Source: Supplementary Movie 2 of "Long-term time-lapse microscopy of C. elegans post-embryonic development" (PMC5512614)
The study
The authors confine single C. elegans larvae, free to move and feed, in small hydrogel chambers filled with bacteria. They use fast image acquisition to follow cells inside each animal from hatching towards adulthood.

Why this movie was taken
It tests whether the set-up can follow a seam cell lineage in one animal. Seam cells form a row along each side of the body. The animal carries wIs51[SCMp::GFP], a nuclear GFP marker for seam cells, without the lineage mutation studied elsewhere in the paper; bright spots are nuclei. White markers point to seam cells of the V1 lineage; other nuclei belong to hypodermal cells. Single grey-scale fluorescence panel, computationally straightened and aligned to the posterior-most V1 seam cell. The animal is not immobilised, so the distance between cells and objective can change and affect sharpness. Volumes were taken every 20 min at 22 °C; the printed clock gives hours after hatching (0 to 40 h). Scale bar 10 µm.

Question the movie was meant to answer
When do cells of the V1 lineage divide during larval life, and what becomes of the daughters' nuclear fluorescence?

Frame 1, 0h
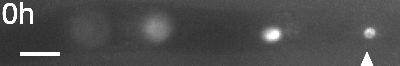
The larva has just hatched, and its V1 seam cell is still a single, undivided founder: one compact, round SCMp::GFP nucleus about 3 µm across, with no paired daughter beside it. Its shape suggests interphase, although GFP in the nucleus does not show the chromosomes directly. Three more nuclei lie toward the head in the same row, spaced by tens of micrometres; their order suggests H2, H1 and H0 of the seam, though the movie does not label them. The blur of the two most anterior probably reflects their depth, so their dimness cannot be read as low expression.

Seam cells are stem-like epidermal cells along each flank, embedded beside the large hyp7 syncytium and helping to make cuticle. From other work, V1 normally divides once per larval stage in a stem-like way, with an extra symmetric division in early L2 that doubles the seam cells. In the asymmetric divisions, the anterior daughter typically joins hyp7 while the posterior one remains seam. Wnt/β-catenin asymmetry biases these fates, and heterochronic genes set their stage.

The animal feeds and grows here, so the movie can test when V1 divides, and whether daughters leaving the seam lose nuclear GFP while the remaining stem-like cells keep it.

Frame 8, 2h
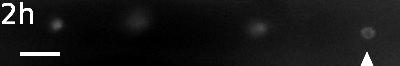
V1 stays undivided through its first two hours, probably in the growth phase before its first L1 division. Its nucleus remains single, and a rim of SCMp::GFP now surrounds a darker centre. That centre is probably the nucleolus, which excludes much nuclear GFP; it need not signal chromosome condensation. The nucleus may be slightly wider, about 3.5 µm, but this is close to the blur limit.

The three seam cells ahead of V1 have not divided either. Their distance from V1 fluctuates, but the span to the most anterior one lengthens from roughly 70 to 78 µm, consistent with early growth, although posture could contribute. In other work, feeding after hatching activates insulin signalling, which relieves DAF-16 and CKI-1 restraint on seam divisions.

The anterior nuclei became sharp and bright, then blurred again within the interval, supporting the earlier reading that depth dominates their brightness. V1's dimmer signal, on a darker background, is therefore not evidence of reporter loss.

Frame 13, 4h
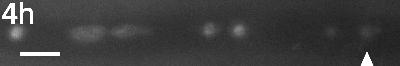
V1 has made its first larval division. It was still one nucleus at the start of hour 4, about 4 µm across after some enlargement that fits passage through S/G2, and about 20 minutes later two faint nuclei lie roughly 9 µm apart along the body axis. The marker stays with the posterior one, V1.p, the expected seam daughter; the unmarked anterior V1.a should join hyp7. Both still carry SCMp::GFP, so fate has not yet separated them. Their faintness could reflect depth, or GFP released when the nuclear envelope broke down and diluted between the daughters.

H2 and H1 also appear as pairs in this interval, while the most anterior nucleus stays single. H0 is known not to divide in L1, so this strengthens the earlier identities. The near-synchrony suggests a shared release into the cell cycle. H1's daughters are diffuse and elongated, probably because reporter is still in the cytoplasm just after mitosis, although blur could contribute.

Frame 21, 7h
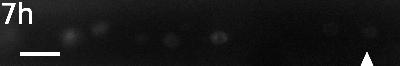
V1's daughters spend this interval as settled interphase nuclei, with no further V1-lineage division. By 5–6 h V1.a and V1.p are each compact nuclei about 3–3.5 µm across with dark centres, probably rebuilt nucleoli. Their separation stays mostly near 9–11 µm. V1.a still holds SCMp::GFP about as brightly as V1.p around 6 h, so its expected entry into hyp7 has not yet caused reporter loss; GFP persists after transcription stops and cannot time fusion. Both are very faint at 7 h, but so is the whole image.

H1's elongated haze has become two discrete nuclei by late 5 h, supporting recent mitosis followed by GFP re-import, although sharper focus contributed. H2's daughters move from about 7 to 12–15 µm apart, probably through cell rearrangement and growth. A faint extra nucleus just ahead of them at 7 h could be a hypodermal nucleus entering focus or an H2.a division; one view cannot decide.

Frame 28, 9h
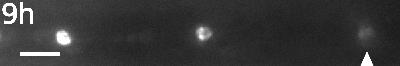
V1's daughters now separate by reporter level: V1.p keeps SCMp::GFP as a single seam nucleus, while V1.a loses it. V1.a still had about 0.7–0.8 of V1.p's signal in hour 7, but falls to about one third at the start of hour 8 and about a tenth by its end. V1.p is sharp and brightening then, as is H2's seam nucleus, so focus on V1.a alone is unlikely to explain the split; rising seam signal contributes to it. V1.a's own signal also drops more than twofold within about an hour, probably too fast for reporter shut-off alone. V1.a probably fused with hyp7, a step known to require EFF-1 (PMC8105389), letting its GFP spread through the syncytium; membranes are not visible here.

H2's posterior daughter also stays bright while the two small nuclei ahead of it fade. Their repeated appearance favours the H2.a division left open earlier; in the known lineage H2.aa becomes the anterior deirid socket. H1's pair reduces to one bright nucleus, consistently the anterior one, while the posterior one is blurred as well as dim. Another animal filmed in this study shows the same pattern, so H1 may really keep its anterior daughter, though depth could still contribute. V1.p does not divide, as expected before L2.

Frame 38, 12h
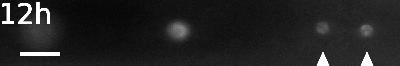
V1.p now divides again, about eight hours after V1's first division, and both daughters are marked as V1-lineage seam cells. This fits the early-L2 symmetric division, which enlarges the seam row; in other work LIN-28 and HBL-1 promote this stage-specific programme (PMC11304605). V1.p remained a single nucleus, roughly 4 µm across, through 11 h. Early in hour 12 its GFP turned faint and spread along the body axis while H2's seam nucleus stayed bright, suggesting nuclear envelope breakdown, though depth may contribute. Two nuclei are resolved 20 minutes later, and by the current frame, about 3 µm across, they lie 11 µm apart. Their similar SCMp::GFP suggests roughly equal inheritance, but cannot yet prove fate, since V1.a also kept GFP for hours.

V1.a's nucleus does not return even when V1.p is sharp, strengthening its inferred reporter loss through fusion. H2's seam cell has not visibly divided; in known lineages it skips the doubling division. H1 is also still one sharp, bright nucleus when V1's pair first appears, so V1 divides ahead of it, although H1 is blurred in the current frame. The V1–H2 spacing shrinks, then rebounds, probably reflecting posture rather than migration.

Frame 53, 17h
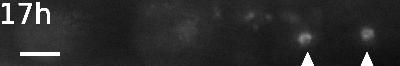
Both V1.p daughters divide again within about two hours of the doubling division, confirming that it produced two proliferative seam cells. Late in hour 13, V1.pa's SCMp::GFP becomes a faint haze over 10 µm long while V1.pp is still a compact nucleus, so V1.pa probably enters mitosis first and releases its nuclear GFP. By 14 h four small nuclei lie in a row about 7 µm apart, and the markers follow the posterior nucleus of each pair, V1.pap and V1.ppp.

This round is asymmetric. All four nuclei carry GFP at first and are still discernible, though dim, late in hour 15. The anterior sisters sink into the background during hour 16 and are not resolved early in hour 17, while the marked posterior ones brighten, now about 16 µm apart. The anterior sisters probably fuse with hyp7 and dilute their reporter, as inferred for V1.a; general dimness in hour 16 hides the exact time.

The head seam divides close behind V1.p. H2's seam cell is a pair in hour 13, when H1's GFP spreads into a haze more than 15 µm long that resolves into two nuclei 20 minutes later. H2's anterior daughter is later the dimmer one, fitting its single, asymmetric L2 division, although depth may contribute.

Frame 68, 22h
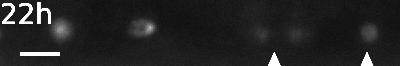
V1.pap now divides again, apparently beginning the L3 round ahead of its sister, V1.ppp. It was still one nucleus late in hour 21; by 22 h two faint SCMp::GFP nuclei lie about 9 µm apart around its former position, while V1.ppp remains single. Their faintness beside V1.ppp fits mitotic release and sharing of GFP, though depth may contribute. The marker falls between them, so neither is yet singled out as seam; from the known lineage, V1.papp should remain seam and V1.papa join hyp7.

Before this, both cells spent hours in interphase, with dark-centred nuclei at 20 h. Their spacing grew from about 15 to 20 µm by late hour 21, probably through body growth. The anterior L2 sisters stayed undetectable even when the marked nuclei were sharp, strengthening their inferred reporter loss after fusion. The roughly eight-hour gap since the asymmetric L2 division resembles that between the L1 and L2 rounds, suggesting stage-linked release from quiescence. H2's nucleus is elongated, but no division is clear.

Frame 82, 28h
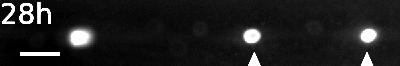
The L3 round completes and ends asymmetrically, leaving two seam cells. V1.ppp follows V1.pap into division within about 20 minutes, and during hour 23 there are two clear pairs, sisters about 10 µm apart. The markers follow the posterior nuclei, V1.papp and V1.pppp, supporting the earlier fate prediction.

All four nuclei reform with dark centres and carry fairly similar SCMp::GFP at 24 h. V1.papa and V1.pppa then fade, from roughly half to three quarters of their sisters' signal at 25 h to less than a fifth by late hour 26, and are only faint rings at 28 h, while their sisters become very bright. Because neighbours in the same view diverge, depth alone is unlikely. The anterior nuclei persist, 13–14 µm ahead of their sisters and slightly off the seam line, so they lose reporter rather than die, as expected if they join hyp7 and share their GFP. The seam nuclei's severalfold brightening widens the contrast and could be renewed expression or better focus.

H2's seam cell is also a pair at 23 h. Its long nucleus at 22 h was still compact and dark-centred, without released GFP, so it was probably a cell about to divide. By 28 h the V1 seam nuclei lie about 29 µm apart, consistent with growth.

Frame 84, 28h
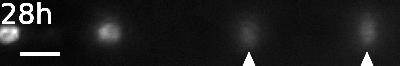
V1.papp and V1.pppp probably stay in interphase over these 40 minutes, after the L3 division and before the last larval one. Each remains a single SCMp::GFP nucleus, still about 29–30 µm from the other, so neither has visibly produced daughters.

Both nuclei fade suddenly from bright and compact to faint haze, but this is probably depth rather than reporter loss. The seam nucleus ahead of H2's, probably H1's, is sharp with dark interior patches, and H2's is intermediate, as expected if the body tilts away from the focal plane. The haze also spreads across the body axis, unlike the axial spread seen around earlier divisions. Nuclear envelope breakdown would have to coincide in both cells, so it is less likely, though not excluded.

The V1–H2 spacing shortens from about 43 to 35 µm, probably through posture or tilt. V1.papa and V1.pppa are now undetectable, but under this blur that adds no evidence of further reporter loss.

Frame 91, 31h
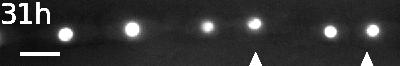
V1.papp and V1.pppp have now made their last larval division, about seven to eight hours after the L3 round, at a time that fits early L4. Both were still single at 29 h, with nuclei stretched to about 4.5–5 µm along the body axis, probably enlarged in S/G2. At the start of hour 30 V1.papp's SCMp::GFP has spread into an even, spindle-shaped haze about 14 µm long, while V1.pppp is still a sharp, bright nucleus. V1.papp therefore breaks down its nuclear envelope first, as V1.pa probably did in L2, and V1.pap divided before its sister in L3. Twenty minutes later both are faint pairs, V1.pppp's daughters the closer together, and by 31 h compact, bright sisters lie 10–12 µm apart. The markers follow the posterior nuclei, V1.pappp and V1.ppppp, the expected seam daughters. All four still carry SCMp::GFP, so fate has not yet separated them.

H2's seam cell is single when V1.papp is in mitosis, then a haze about 19 µm long when the V1 pairs first appear, and then two nuclei. It divides about 20 minutes after V1.papp, its GFP released and re-imported.

The V1 nuclei were bright again at 29 h and still undivided, supporting depth as the cause of the fading at 28 h.

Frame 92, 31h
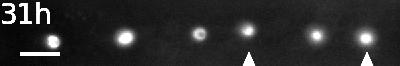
The L4 daughters are early in interphase after their last larval division, and none of the seam cells here divides again in this interval. V1.pappa, the anterior sister in the more anterior V1 pair, shows a rim of SCMp::GFP around a dark centre, probably a nucleolus reassembled after mitosis. The same rim was visible late in hour 30, so this nucleus had already been rebuilt; at 31 h its brightness or blur hid the centre, rather than the structure forming only now.

The V1.pppp daughters move from about 10.5 to 12.5 µm apart and H2's from about 16.5 to 18 µm, while the V1.papp daughters stay near 12 µm. Sisters may be spreading slightly as the epidermis rearranges, but posture could account for changes this small.

All four V1 nuclei still carry SCMp::GFP. V1.pappa holds about nine tenths of its posterior sister's signal, as it did in the previous frame, and the V1.pppp daughters remain similar, so reporter loss on joining hyp7 is not yet established. After earlier divisions, such loss took hours to show.

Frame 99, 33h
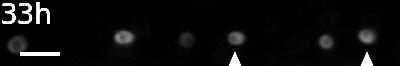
The anterior L4 daughters begin to part from their seam sisters by reporter level, about two to three hours after the last division. V1.pappa declines first: its SCMp::GFP is now well below that of V1.pappp behind it and H2's posterior daughter ahead, so a simple depth gradient is unlikely. It probably is joining hyp7 and sharing its GFP. V1.ppppa is only slightly dimmer than V1.ppppp, so its loss is not yet established.

The posterior daughters show no further mitosis. Their dark-centred nuclei are slightly stretched along the body axis, about 4–4.5 µm, while their anterior sisters stay rounder, possibly because the remaining seam cells are elongating to reconnect. All nuclei nearly vanish early in hour 33 but return singly, which fits depth rather than division.

The V1 seam nuclei separate from about 30 to 33 µm, consistent with growth. The V1.pppp daughters are back near 10 µm apart, so their earlier spreading was probably posture.

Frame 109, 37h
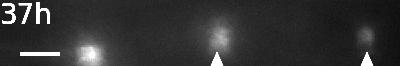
The L4 division now resolves into the same two fates as the earlier asymmetric rounds, with V1.pappp and V1.ppppp remaining seam and both anterior sisters losing reporter. At 34 h V1.pappa and V1.ppppa each still hold about half of their sisters' SCMp::GFP. By the next sharp view, in hour 36, both are below a tenth: V1.ppppa is a faint ring about 13 µm ahead of a bright V1.ppppp, and V1.pappa is barely detectable. Both probably joined hyp7 and shared their GFP, so that V1.pappa's earlier start did not leave it clearly ahead. They are slightly off the seam line and still faintly present, which argues against death. Blur between 34 and 36 h hides the exact timing.

The marked nuclei stay single, about 5 µm long with a dark nucleolus-like centre in V1.ppppp, so no sixth division is seen. Their stronger SCMp::GFP could reflect renewed expression or focus, and it widens the contrast with their sisters. In other work, seam cells exit the cell cycle and fuse with one another through AFF-1 during L4 (PMC8105389); nuclear GFP cannot show this here.

The haze at 37 h, without resolved pairs, fits depth. The 33 to 36 µm separation may combine growth and posture.

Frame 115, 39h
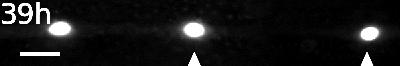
The V1 lineage has apparently stopped dividing: about eight to nine hours after the L4 division, V1.pappp and V1.ppppp remain single, bright nuclei. That is longer than the gap before the L3 and L4 rounds, as expected for terminal seam cells. Blur during hour 38 resolves back to the same single nuclei, so it reflects depth rather than mitosis or reporter loss.

The two nuclei move from about 38 to 44 µm apart during sharp views between late hour 37 and 39 h, while V1–H2 spacing stays near 31–35 µm. Growth probably contributes, but such uneven lengthening suggests posture too. The nuclei are oval along the body axis, up to 5.5 µm long, and a very faint GFP band follows the seam between them. It could be cytoplasmic reporter in elongated or fused seam cells, but fusion is not shown.

A barely visible ring about 15 µm ahead of V1.ppppp, off the seam line, is probably V1.ppppa, supporting persistence in hyp7 rather than death.

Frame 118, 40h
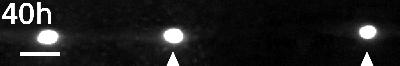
The V1 lineage remains two non-dividing seam cells, V1.pappp and V1.ppppp, about ten hours after the L4 division. Each is one bright SCMp::GFP nucleus, about 4.5–5.5 µm long. During hour 39 both, along with H2's seam nucleus, blur briefly across the body axis and return single, which fits depth rather than mitosis.

The V1 nuclei go from about 44 to 49 µm apart, almost all within 20 minutes, while V1–H2 spacing stays near 31–34 µm. That is too fast and local for growth alone, so posture or nuclear movement within elongated seam cells probably contributes. The faint GFP band also reaches toward H2's nucleus, compatible with a continuous seam, but fusion remains unshown. V1.ppppa's ring is no longer clear, which could be further dilution of its reporter or a small change in focus.

Over nearly 40 hours, V1 divided at about 4, 12, 13–14, 22–23 and 30 h. Only the 12 h round enlarged the seam pool; the other rounds produced seven anterior daughters that lost reporter, probably into hyp7.

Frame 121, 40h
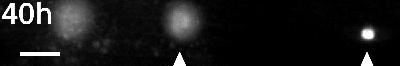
The V1 lineage stays out of the cell cycle over this last hour or so, with V1.pappp and V1.ppppp still two single seam cells and no daughters visible. V1.pappp and H2's seam nucleus go from compact and bright to round hazes about 8–9 µm across, while V1.ppppp stays sharp. The blur is nearly round rather than axial and hits two neighbouring cells together, so the body has probably tilted away from focus anteriorly; mitosis or reporter loss is unlikely. V1.ppppp looks smaller, roughly 3.5 µm, but its SCMp::GFP was saturated before, so this need not be nuclear shrinkage.

V1 spacing holds near 49 µm, then falls to about 46 µm, and V1–H2 spacing falls from about 31 to 27 µm. Growth cannot shorten the row, which strengthens posture as a contributor to the earlier jump to 49 µm.

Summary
Seam cells act as epidermal stem cells, dividing in stage-linked rounds that feed hypodermis while maintaining the seam. V1 begins as one SCMp::GFP nucleus at 0 h and divides at about 4 h. V1.p keeps the reporter, while V1.a loses it mainly between late hour 7 and the end of hour 8. At about 12 h V1.p divides into two cells that both divide again at 13–14 h, so this round enlarged the seam pool. The 13–14 h, 22–23 h and 30 h rounds are asymmetric: each posterior daughter stays bright and is followed as seam, while each anterior sister fades. Seam nuclei also brighten as their sisters fade, which widens the contrast. No sixth division is seen by the end of the movie, and V1.pappp and V1.ppppp remain single nuclei. In other work, Wnt/β-catenin asymmetry biases daughter fates, heterochronic genes such as lin-28 set the stage of each division, and EFF-1 fuses anterior daughters with hyp7. The fading probably reflects that fusion, but neither membranes nor these regulators are visible here. Nuclear spacing grew as the larva did, with posture adding fluctuations.

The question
V1-lineage cells divide at about 4, 12, 13–14, 22–23 and 30 h, most to within one or two 20-minute steps. Sisters start with similar nuclear GFP; after the asymmetric rounds the anterior ones lose it and the posterior ones keep it. The 9 h frame shows V1.p alone, though faint. At 28 h both anterior L3 daughters are faint rings beside bright sisters, and at 33 h V1.pappa is dimming before V1.ppppa. The movie answers division timing clearly in this animal. It answers reporter fate partly: the final outcome is clear, but dimness in hour 16 and blur between 34 and 36 h hide when loss is completed. In the last frame V1.pappp is out of focus, so its brightness cannot be compared with V1.ppppp. Fusion is inferred.

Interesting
First, the anterior branch runs slightly ahead in all three rounds after doubling: V1.pa probably enters mitosis before V1.pp in hour 13, V1.pap divides about 20 minutes before V1.ppp in L3, and V1.papp releases its GFP at the start of hour 30 while V1.pppp is still a compact nucleus. Confidence is moderate to high for this animal. A lineage-mutant animal filmed in the same study appears to run posterior-first, so the order may be set within an animal rather than fixed. A CDK activity sensor imaged every few minutes in many wild-type animals would test this.

Second, reporter loss differs in delay and pace. V1.a holds its GFP for over three hours and then falls from about 0.7 to 0.1 of V1.p's signal within an hour. The L3 daughters fall from roughly half to three quarters to under a fifth in about 80 minutes, then persist as faint rings. V1.pappa instead stays at about a third to a half of its sister from 32 to 34 h. Fusion might be delayed, or GFP might spread at different rates as hyp7 grows; seam brightening and focus limit confidence to low or moderate. Membrane markers, eff-1 mutants and photobleaching could separate fusion, dilution and degradation.

Third, late seam nuclei become oval and a faint GFP band joins them at 39–40 h, while V1 spacing changes unevenly. Cells may be elongating or fused, with nuclei shifting inside; confidence is low. A junction marker such as AJM-1, in wild type and aff-1 mutants, would test this.

